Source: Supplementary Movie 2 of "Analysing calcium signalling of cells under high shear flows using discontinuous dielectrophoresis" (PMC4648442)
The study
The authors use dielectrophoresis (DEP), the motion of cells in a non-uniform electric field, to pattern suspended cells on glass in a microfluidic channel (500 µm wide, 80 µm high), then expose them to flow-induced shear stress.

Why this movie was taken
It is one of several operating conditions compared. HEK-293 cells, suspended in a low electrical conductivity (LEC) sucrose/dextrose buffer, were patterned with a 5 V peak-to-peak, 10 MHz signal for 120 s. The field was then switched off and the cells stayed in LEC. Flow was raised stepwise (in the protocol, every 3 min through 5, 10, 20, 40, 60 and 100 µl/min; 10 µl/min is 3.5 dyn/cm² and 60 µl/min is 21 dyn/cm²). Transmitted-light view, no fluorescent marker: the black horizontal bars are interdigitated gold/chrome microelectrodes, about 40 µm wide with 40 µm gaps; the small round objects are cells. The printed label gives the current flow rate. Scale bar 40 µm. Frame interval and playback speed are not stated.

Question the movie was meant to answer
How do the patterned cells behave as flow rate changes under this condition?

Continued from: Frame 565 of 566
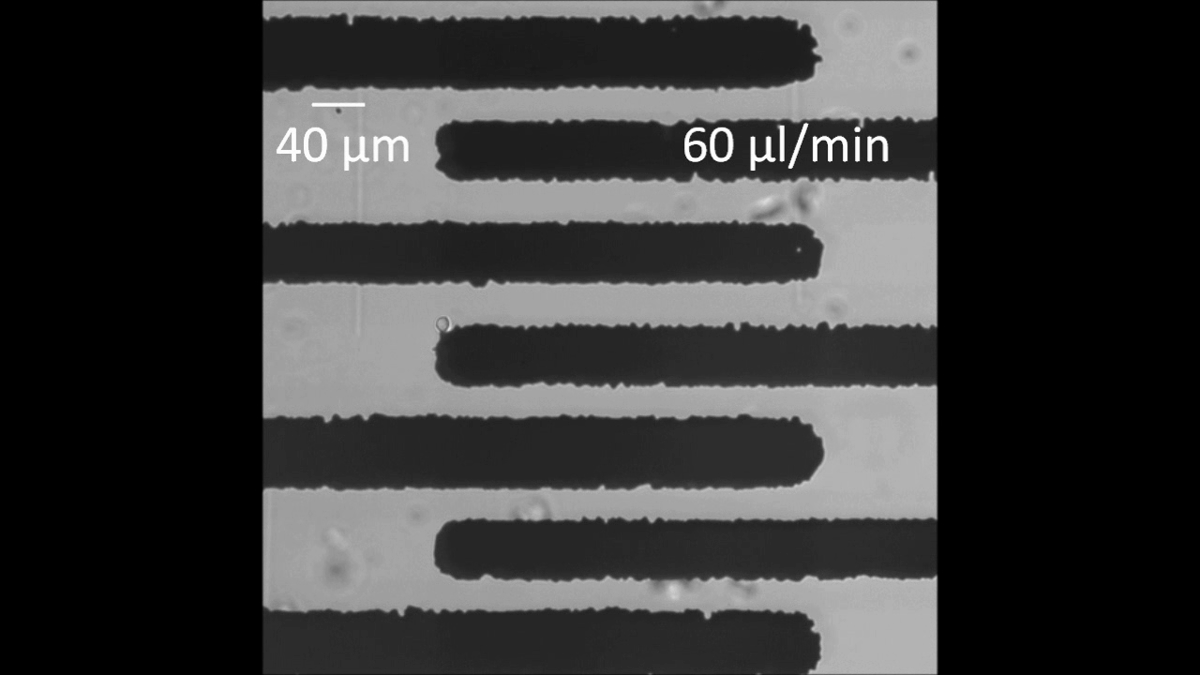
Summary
Positive DEP had drawn rounded HEK-293 cells to electrode edges and tips. With the field off, these cells were held only by contact with glass, metal or neighbours, probably weak, non-specific adhesion. The frame interval is unknown, so times are frame numbers.

The movie is four short clips (from frames 91, 211, 331 and 451), and every large loss falls in a cut. At 10 µl/min (frames 91–210), nearly all captured cells held, while unattached cells drifted past without joining. One lone cell crept about 6 µm downstream, and a pair slid about 7 µm after a collision. The next clip (211–330), labelled 40 µl/min, begins with most tip and sparse-gap cells gone and patches left in the packed gaps. A third clip (331–450), also labelled 40, begins with those patches thinned. At 60 µl/min (451–565) one tip cell remains, and it does not move.

The first "40" is probably 20 µl/min. Companion movies run 10, 20, 40, 60 and 100 in clips of the same length, and streaks from passing material nearly double (about 16 to 30 µm) between the two "40" clips. Streaks at 60 lengthen more than the labels predict, so they are not a calibrated speed measure.

Within clips, residents barely moved, round and unspread. Together the losses fit cells differing in adhesion strength, but loss at a flow step and slow shedding off camera cannot be told apart.

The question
The movie answers this mostly. Without DEP in LEC buffer, the pattern tolerated 10 µl/min (3.5 dyn/cm²), lost most cells by the next step shown (probably 20 µl/min, about 7 dyn/cm²; labelled 40), thinned again at 40, and kept one visible cell at 60 µl/min (21 dyn/cm²). It is therefore unsuitable for studying many cells at high shear.

The exact failure thresholds are not shown: detachment is never filmed, one label is doubtful, and 5 and 100 µl/min are missing. Cells over opaque metal cannot be counted. In the companion movies, HEK-293 patterns stayed largely intact to 100 µl/min with the field left on in LEC (Movie 1), or with the field discontinued in the condition titled LEC-HEPES (Movie 3). So the losses are not inevitable at these flows: holding by DEP, or a condition with HEPES, prevents most of them. How each acts on adhesion is not shown.

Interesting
First, weak contacts can slip without breaking. A lone cell crept downstream and a collided pair slid together, while neighbours stayed fixed. Confident in the movement; rolling and sliding are not separated. Test with surface-marked cells, higher frame rate and a known time base.

Second, neighbouring cells differ greatly in retention. Crowding and pairing did not ensure survival, and the last cell, probably at its site since 10 µl/min, sat beside ragged metal. Either the cell's surface or the site could matter. Confident in the variability, not its cause. Test by repeatedly loading the same electrodes, mapping survivor sites, and comparing smooth edges and coated glass.

Third, a doublet drifted intact at 10 µl/min, so cell–cell cohesion can withstand transport there. It could be cadherin bonding, incomplete dissociation or recent division. Moderate confidence in cohesion, low in mechanism. Test with calcium chelation, cadherin blocking and a membrane label.

The paling of cells at frame 211 coincides with a change of focus and brightness, so it is probably not biological.

